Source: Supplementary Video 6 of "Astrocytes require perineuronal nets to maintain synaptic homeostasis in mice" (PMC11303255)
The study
The authors ask how perineuronal nets, the dense extracellular matrix around parvalbumin (PV) inhibitory neurons, relate to astrocytes and synapses in adult mouse somatosensory cortex.

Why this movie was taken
It is the enzyme-treated example, paired with a control movie. An acute slice from a PvTdTomato mouse was treated with chondroitinase ABC (ChABC), which digests the nets. Astrocytes express the glutamate sensor iGluSnFR (green, brighter when extracellular glutamate rises). Astrocytic processes around a PV neuron in layers 3-4 were filmed by two-photon microscopy at about 40 Hz; the tdTomato channel is not apparent here. One electrical pulse (500 µA) was given in layers 5-6. Left: in ACSF, before drugs. Right: same slice after TBOA + DHK, which block glutamate transporters. Top: fluorescence. Bottom: fluorescence traces (white, ACSF; red, drugs) with a moving blue line, presumably the time cursor. Trace scale bars: 20 a.u., 2 s. No spatial scale or clock is shown.

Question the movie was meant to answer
How does the sensor signal around the neuron behave after stimulation in a ChABC-treated slice, without and with transporter block?

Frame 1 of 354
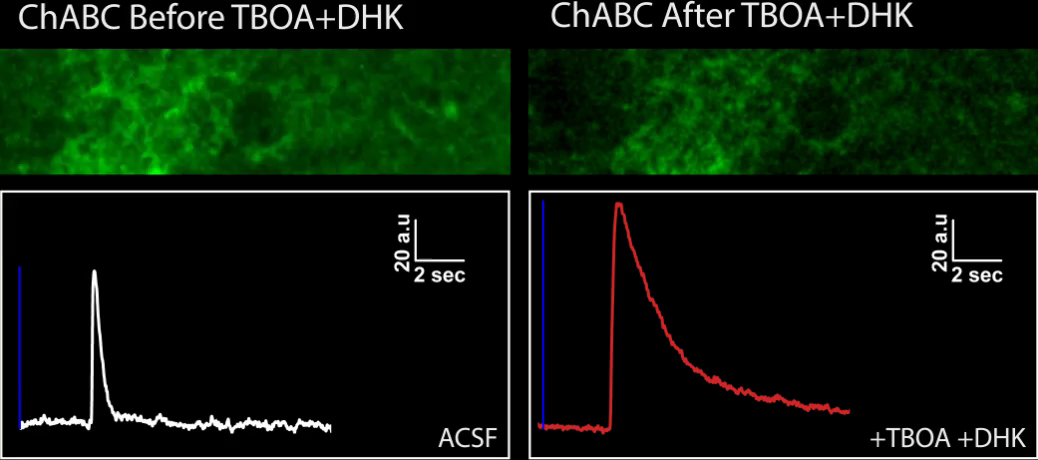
Astrocytes are at rest here, their fine, spongy processes filling the neuropil and carrying iGluSnFR on their membranes, so the sensor reports glutamate just outside them. The processes border a rounded, sensor-free space, probably the PV neuron's cell body, which lacks the sensor. Its perineuronal net should have been digested by ChABC, although the matrix is not visible.

In cortex generally, stimulated axons release glutamate, and astrocytes rapidly bind and take it up, mainly through GLT-1 with help from GLAST. This limits spread and ends the signal. The pulse in layers 5–6 should drive release here; DHK blocks GLT-1 and TBOA blocks the transporters broadly, so comparing the two conditions tests how much clearance still depends on uptake after net digestion.

Both cursors sit in the flat baseline, about 3 s before the plotted rise. Resting signal varies between territories, probably partly with sensor expression and process density. The drug panel is dimmer even inside the sensor-free cell body, so the two panels are probably displayed on different scales and their resting brightness cannot show whether ambient glutamate differs. The pre-drawn traces preview the outcome: a transient that is largely over within about a second in ACSF, versus a larger one still above baseline some 9 s later with transporters blocked.

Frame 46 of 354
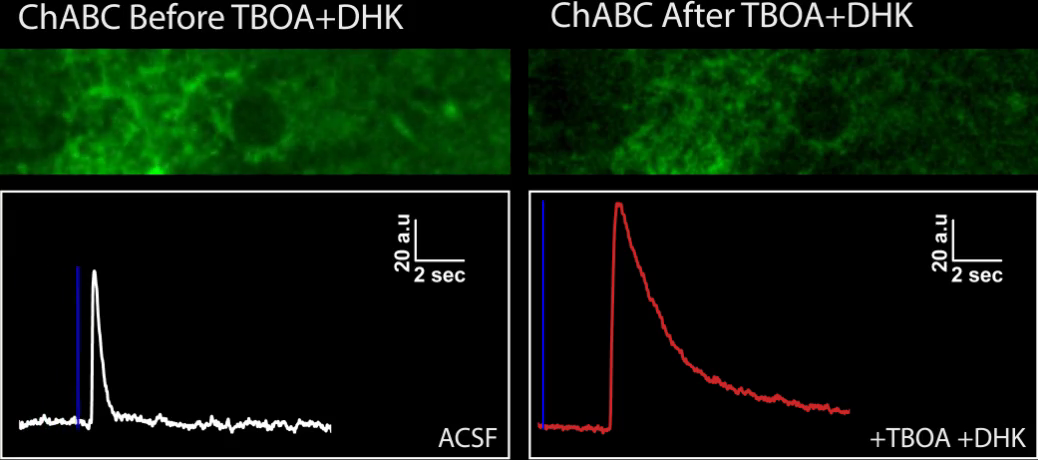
In ACSF, the astrocytes stay at rest for about 3.6 s of recording, and no lasting rise in glutamate is detected around the neuron. Their iGluSnFR signal averaged over the field wavers by only about half a percent along a flat baseline, which ends a little under a second before the evoked rise. The small waverings match those on the plotted trace when each movie step counts as about 0.08 s, so times here follow the images rather than the slower-moving cursor.

Release and uptake are probably in balance here. However, iGluSnFR typically binds glutamate in the micromolar range, while resting glutamate in layer 2/3 of mouse somatosensory cortex has been measured at only 20–30 nM (PMC11541540). Much of this glow is therefore probably unbound sensor, and small tonic changes could go unseen.

The cell body's contrast against its bordering processes does not change beyond flicker, and the tissue does not shift, so nothing suggests that astrocytic processes move or swell.

The drug recording has not advanced, so its unchanged image says nothing about stability under transporter block.

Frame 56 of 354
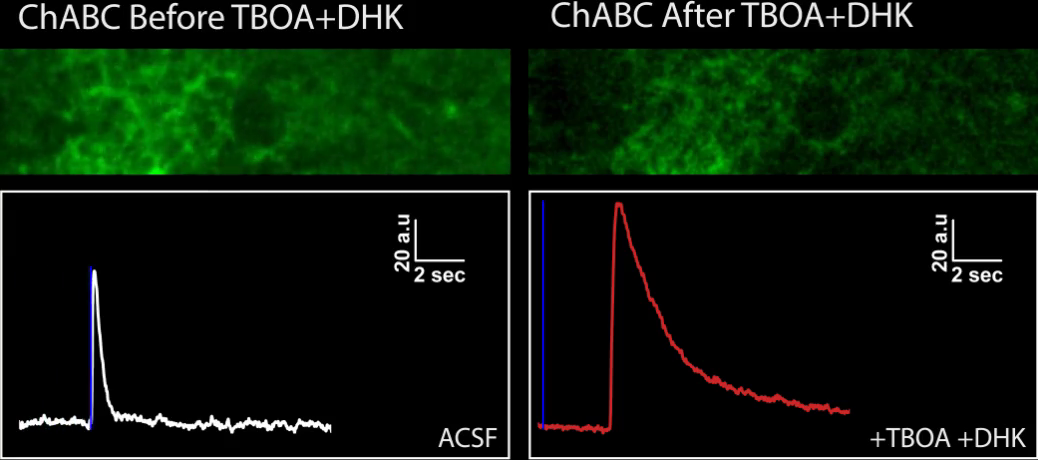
The astrocytes around the ChABC-treated neuron are still at rest in ACSF, right at the edge of the evoked response. Over these last 0.8 s or so of baseline, their iGluSnFR signal shows no sustained brightening in the processes bordering the cell body or in the wider neuropil, even though the cursor has now reached the foot of the steep rise. Any glutamate released so far is therefore too little, or too recent, to show in the image, or the cursor runs slightly ahead of it at this point.

That abruptness fits synchronous release. One pulse probably fires many axons linking layers 5–6 to layers 3–4, and in cortex conduction and vesicle release take only milliseconds, less than one imaging frame. The plotted rise, roughly 0.1–0.2 s, is much slower than that, so it probably also reflects continued network firing, glutamate spreading to astrocytic membranes and trace smoothing.

The transporter-blocked recording still has not advanced.

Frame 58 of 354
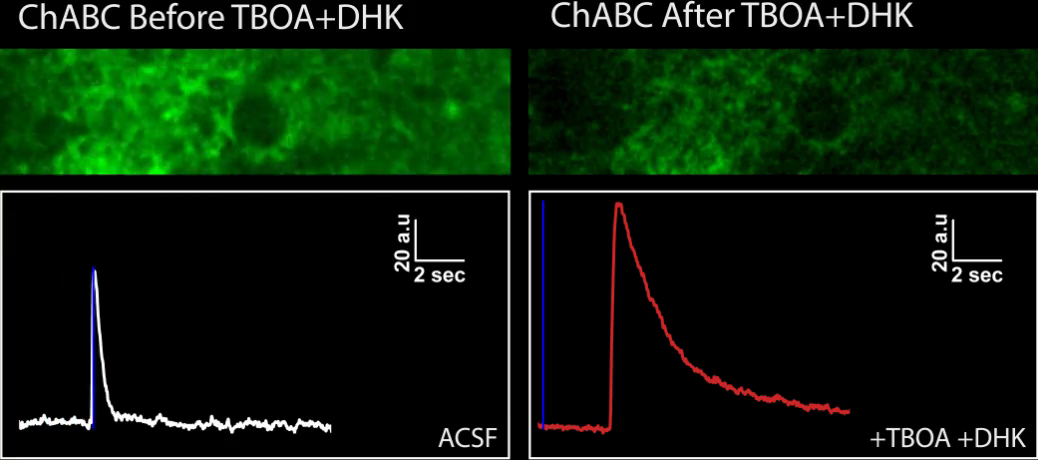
Glutamate now reaches the astrocytes, and the response is at its peak. Over two movie steps, about 0.16 s in ACSF, their iGluSnFR signal climbs by roughly a third of its full rise and then all the way, through the dense processes on one side of the cell body, along its rim and in the dimmer neuropil beyond. On average the field brightens by nearly 30%.

The signal shows no front spreading from one point. Glutamate diffusing from a single source would probably not cover a field about ten cell bodies wide this quickly, so many synapses are probably releasing at nearly the same time. The gain is larger in the bright, dense territory than in the dim neuropil, but as a share of resting signal the two rise about equally. The difference therefore probably reflects more sensor and membrane rather than more release.

The cell body brightens only about a third as much as its rim, probably from out-of-focus processes, because it carries no sensor itself. The brighter rim shows glutamate reaching astrocytic membranes beside it, but this alone cannot show what net digestion changed. Uptake is probably already under way but outpaced by release. The transporter-blocked recording is still waiting.

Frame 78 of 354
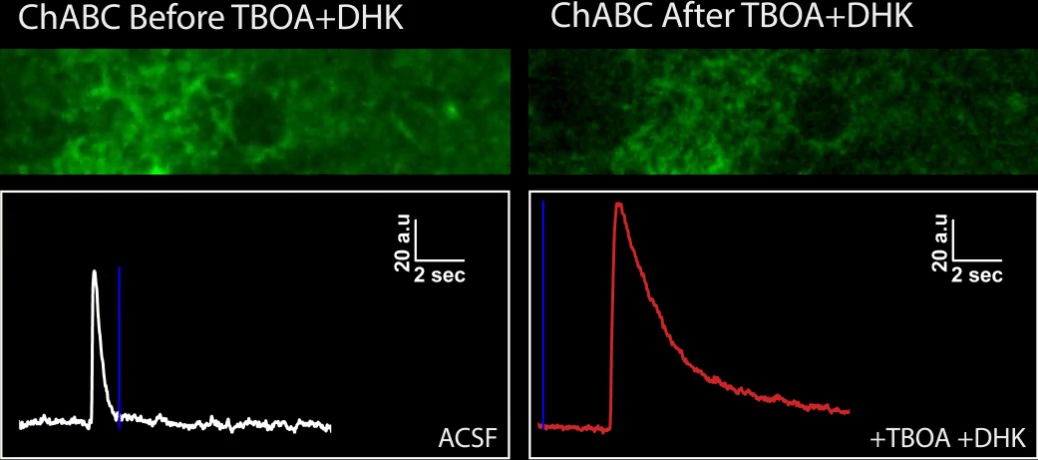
The astrocytes and their surroundings clear most of the evoked glutamate within about 0.8 s. In ACSF, the iGluSnFR signal loses half its rise in roughly 0.25–0.3 s and about 95% in 0.8 s, then slows into a faint tail. The processes dim across the whole field with no retreating edge, so glutamate is probably removed locally throughout rather than draining toward one side.

The neuropil between the dense territory and the cell body runs about one movie step late. Some 0.4 s after the peak it holds roughly 40% of its rise, against about 30% farther away, and the gap is gone by about 0.7 s. Denser release, longer firing or slightly slower uptake beside the neuron could each explain so small a lag.

Transporters on the astrocytic membranes probably bind glutamate quickly and carry it inside, while diffusion dilutes it. The decay is not a direct readout of uptake: continued release can prolong it, and modelling and recordings in cortex show that iGluSnFR competes with transporters and itself slows uptake (PMC7255799).

Clearance is thus still effective after ChABC, but whether net digestion slowed it requires the control movie. How much depends on transporters awaits the drug recording, which still has not started.

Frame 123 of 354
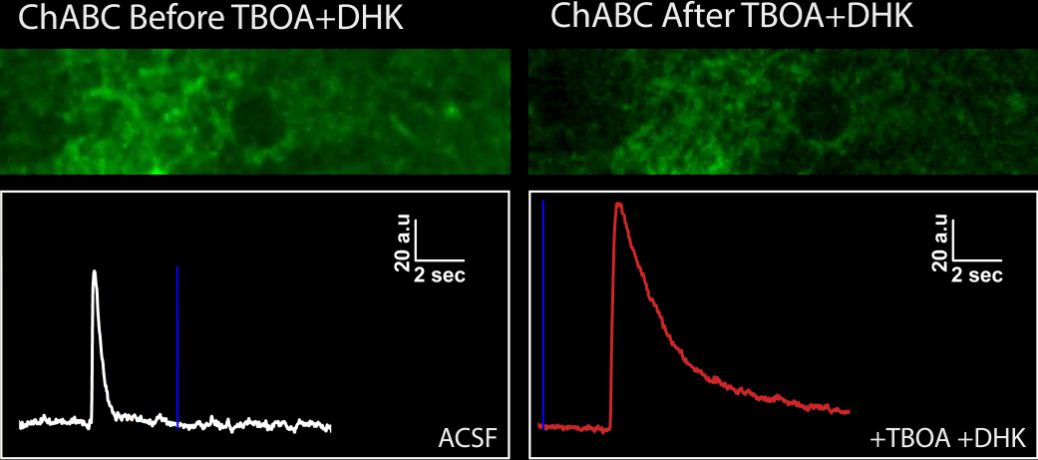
The astrocytes and neuropil return to rest in ACSF and stay there. Over these 3.6 s or so, the small iGluSnFR residue left after the fast decay, roughly 3–5% of the peak, fades into the baseline noise by about 3 s after the peak. The processes beside the cell body and farther away end at much the same level, with no pocket of glutamate held near the neuron. That faint tail could be the last glutamate being diluted and taken up, or low-level late release, but it is too close to the noise to tell.

No second burst follows. One small bump, about 4% of the peak and some 2.6 s after it, appears in the signal averaged over the field as well as on the trace, but it is no larger than the waverings before the stimulus. In other studies, net digestion can alter PV-cell excitability and inhibition; here, one pulse does not set off obvious repeated or sustained release within about 5 s. The transporter-blocked recording still has not started.

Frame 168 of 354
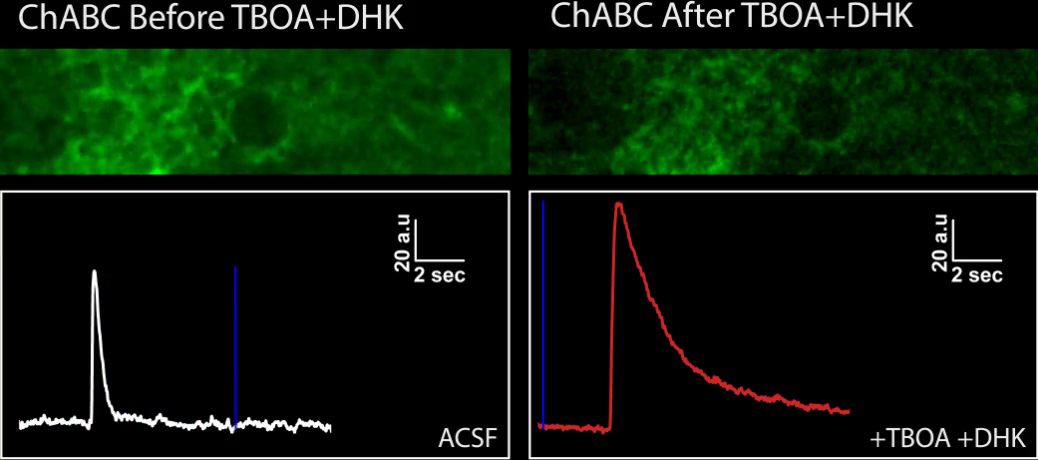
The astrocytes and surrounding neuropil stay at rest in ACSF, now almost 9 s after the evoked rise. Over these 3.6 s their iGluSnFR signal only flickers around baseline. The small bumps on the trace are shared by the whole field and amount to a few percent of the evoked peak at most, with none confined to the processes beside the cell body. Clearance is therefore complete as far as this sensor can tell, with no delayed release and no glutamate seeping back from a hidden pocket around the ChABC-treated neuron.

The baseline sits under 1% below its pre-stimulus level. Mild bleaching or focal drift probably explains this better than a real fall in glutamate, since resting levels are probably already near the sensor's floor.

This quiet stretch is a useful reference: at the same delay, the plotted drug trace still holds roughly 8% of its peak, though that recording has not started playing.

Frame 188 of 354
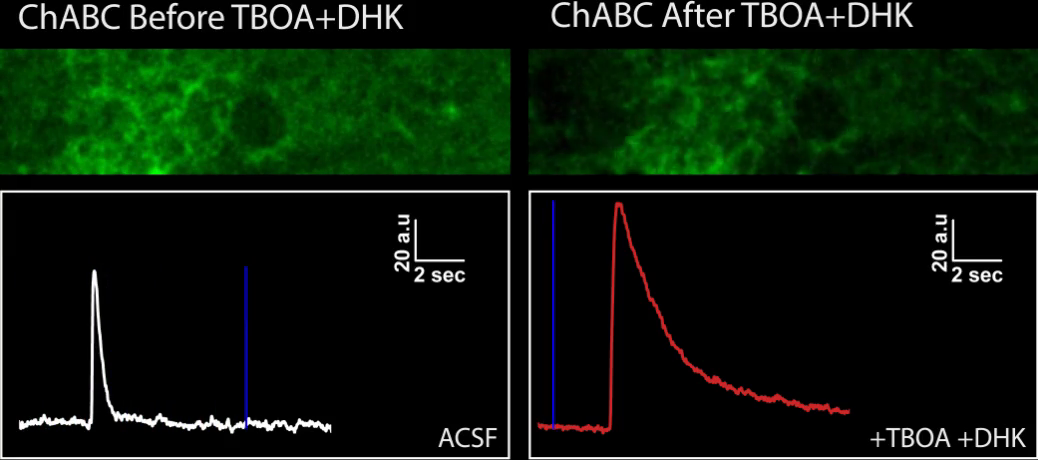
With their glutamate transporters blocked, the astrocytes around the ChABC-treated neuron now come into view as a live recording, and they start at rest. Over the first 0.6 s or so, about 3.7 s before the evoked rise, the iGluSnFR signal stays flat, and the processes beside the cell body show no brightening. Blocked uptake is therefore not causing a visible glutamate build-up or spontaneous bursts over this short stretch. In other slice studies, TBOA can raise ambient glutamate, but any such rise would have settled before filming began, might be too small for this sensor, and could be hidden if the trace is baseline-subtracted.

The cell body's contrast against its bordering processes only flickers and the tissue does not shift, so nothing suggests swelling or process movement.

The ACSF recording showed another quiet 0.6 s and then stopped advancing, about 9.3 s after its rise, so its unchanging image no longer reports stability.

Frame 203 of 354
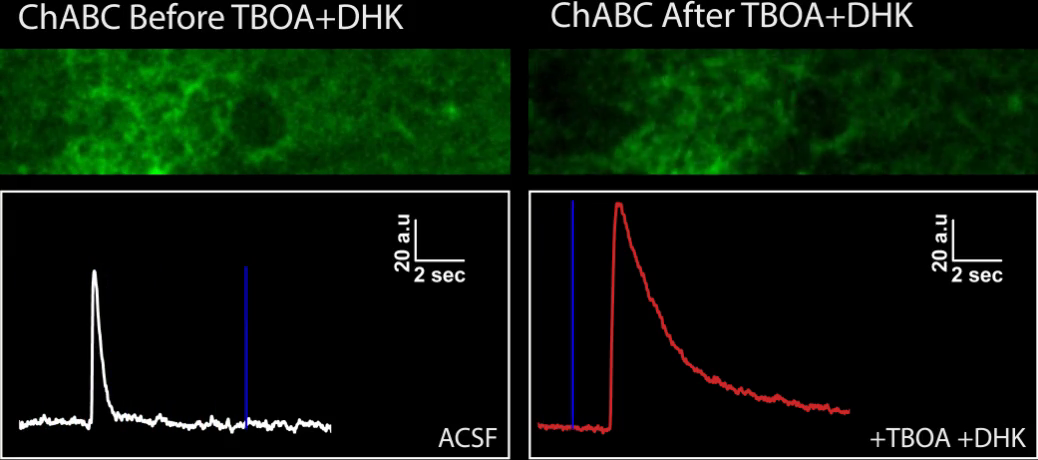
The transporter-blocked astrocytes and neuropil are still at rest, with about 2.5 s left before the evoked rise. Over these 1.2 s the iGluSnFR signal stays level, and the processes beside the cell body and farther away only flicker from frame to frame, with no lasting gain or local flash. At the same plot scale, this baseline fluctuates no more than the ACSF one did.

The steadiness matters because unclaimed glutamate can, in other slice studies, reach extrasynaptic NMDA and metabotropic receptors and alter excitability, sometimes producing spontaneous bursts. Nothing like that is detected here, so the coming response should start from a quiet network rather than ride on activity already under way. Sparse release from single synapses probably still occurs, but it would be lost in a signal averaged over this field. The ACSF recording remains stopped.

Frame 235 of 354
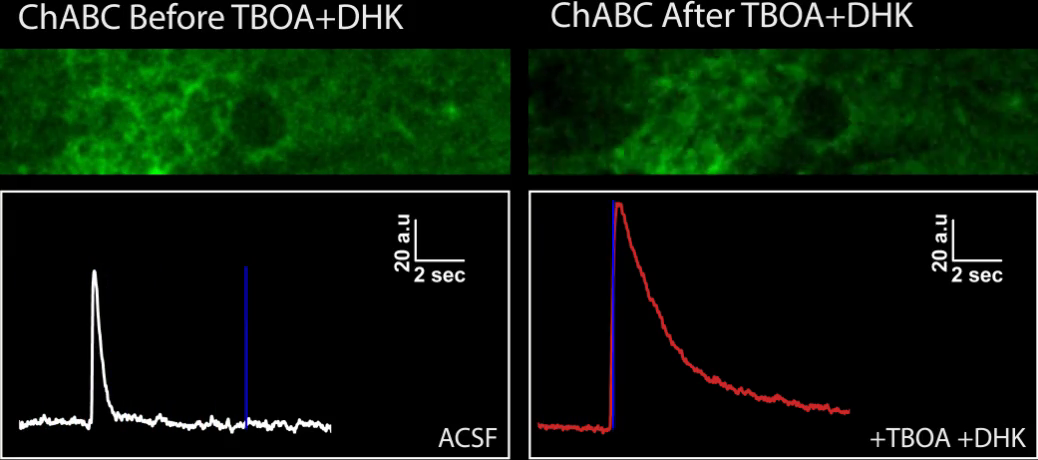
The transporter-blocked astrocytes and neuropil stay quiet until the last step, when the first evoked glutamate arrives. Over about 2.5 s the iGluSnFR signal holds level; then it gains nearly a fifth of its resting brightness at once, far more than the earlier flicker, in the dense processes, beside the cell body and in the dim neuropil alike. The gain is about twice as large along one long edge of the field as along the other. A similar gradient marked the first step of the ACSF rise, so it probably arises because scan lines are collected one after another while glutamate climbs, rather than from a spreading front.

Release itself should still take milliseconds, since these drugs act on uptake. What changes is the fate of the glutamate: transporters normally bind some of it almost immediately, before carrying it inside. With them blocked, more stays free to reach the sensor and neighbouring synapses. That could explain why the plotted peak is about 1.5 times the ACSF peak, although extra network firing and release could contribute. The ACSF recording remains stopped.

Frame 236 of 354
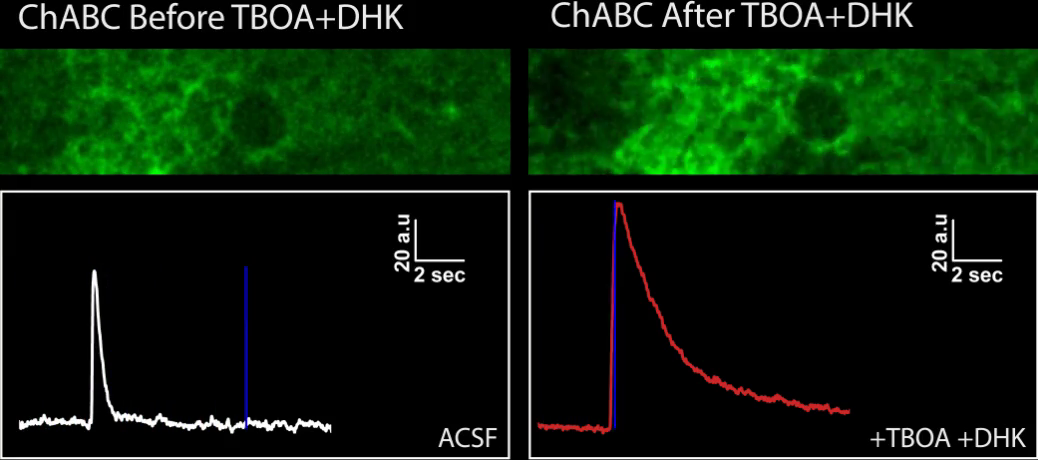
Glutamate now floods the space around the transporter-blocked astrocytes. Within a single movie step, about 0.08 s of recording, their iGluSnFR signal climbs to more than twice its resting brightness on this display, through the dense processes on one side of the cell body, along its rim and in the dimmer neuropil beyond. As in ACSF, no front crosses the tissue, so many synapses probably released nearly together. Nearly all the rise fits into two steps, as it did in ACSF, so blocking uptake has not visibly slowed the onset.

The broad pattern resembles the ACSF response: already bright processes gain most in absolute terms, while sensor-poor patches stay dim, probably reflecting sensor and membrane density. The cell body's outline also lightens, by about half as much as its rim. Because the neuron should carry no sensor, this is probably out-of-focus signal from processes above and below, not glutamate inside it.

With uptake blocked, released glutamate should stay free longer and spread beyond its synapses, but this step shows only its arrival. The ACSF recording remains stopped.

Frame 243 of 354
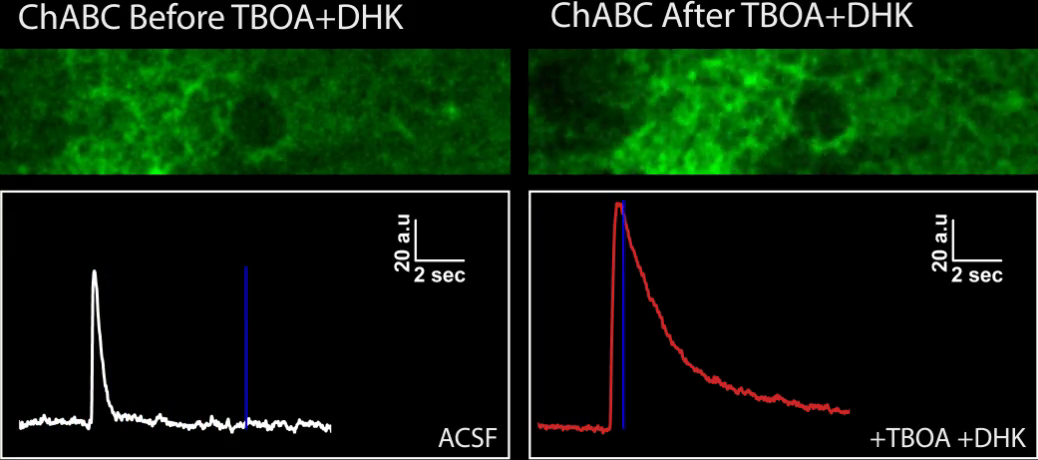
With uptake blocked, glutamate lingers around the astrocytes instead of being quickly cleared. Over about 0.55 s, their iGluSnFR signal crests, holds a nearly flat top for roughly 0.2 s, then starts to fall. The processes beside the cell body, along its rim and farther away stay bright in nearly the same pattern. By this point the signal has lost about 14% of its rise, whereas at a similar delay after the ACSF peak more than 80% had gone.

The flat top suggests that continuing release and slow removal briefly balance. Sensor nearing saturation could also flatten it; if saturation contributes, the 1.5-fold larger peak underestimates the extra glutamate.

The fall that is starting probably reflects release ending, diffusion and whatever transport escapes the drugs. The signal shows no sign of spreading outward or collecting beside the ChABC-treated neuron. The ACSF recording remains stopped.

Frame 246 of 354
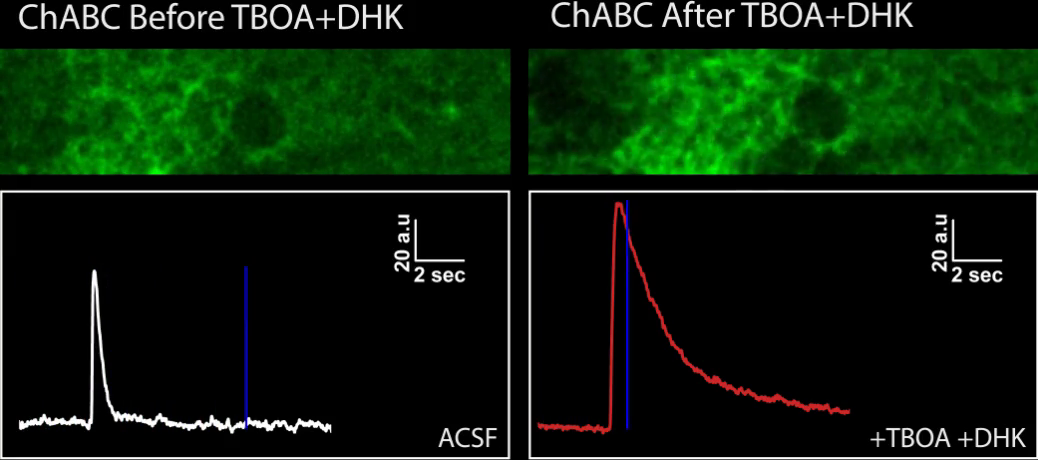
The transporter-blocked tissue has passed its plateau and is now losing glutamate, but far more slowly than in ACSF. Over about 0.24 s, the astrocytes' iGluSnFR signal slips from roughly 14% to a little over 20% below its peak. The dimming is clear beyond flicker, and the processes beside the cell body so far keep pace with the rest, so the signal shows no pocket of glutamate held around the ChABC-treated neuron. At a similar delay after its peak, the ACSF signal had lost about 90% of its rise.

Removal now probably outpaces release, with diffusion out of the stimulated tissue and any unblocked transport doing the work that astrocytic uptake normally does. Glutamate rebinding to the sensor and to receptors may slow it further.

The signal falls promptly once it leaves the plateau, which weakens the idea of strong sensor saturation, since that would tend to soften the early decline, but does not rule it out. The ACSF recording remains stopped.

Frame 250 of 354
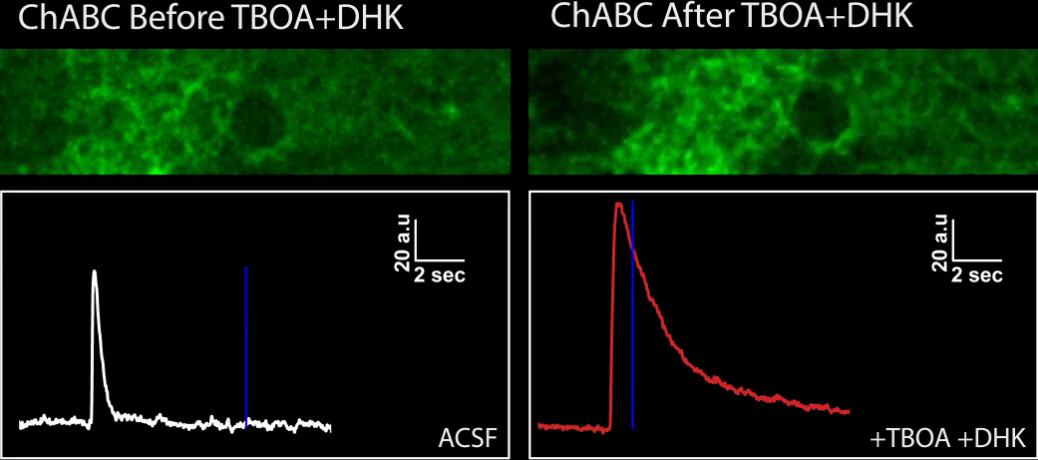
About a second after cresting, glutamate around the transporter-blocked astrocytes has only now fallen to roughly the level the ACSF response reached at its peak, if the two traces share a scale as drawn. Over about 0.3 s, their iGluSnFR signal falls from a little over 20% to just over 30% below its own peak. By this delay the ACSF signal was within about 5% of baseline.

The processes dim across the field, but those between the dense territory and the cell body begin to lag, holding about 75% of their rise while the sparse neuropil farther off holds about 70%. The difference is small, but it lies where the ACSF decay also ran late.

Measurements in other brain tissue suggest that free glutamate could spread a cell body's width or more in a second, so differences between individual synapses should be largely evened out. What remains probably leaves through slow diffusion from a much larger activated region and any transport that escapes the drugs, although lingering release could also slow the fall. Nearby neurons are probably exposed for longer too, including at extrasynaptic receptors, but this sensor cannot show their responses. The ACSF recording remains stopped.

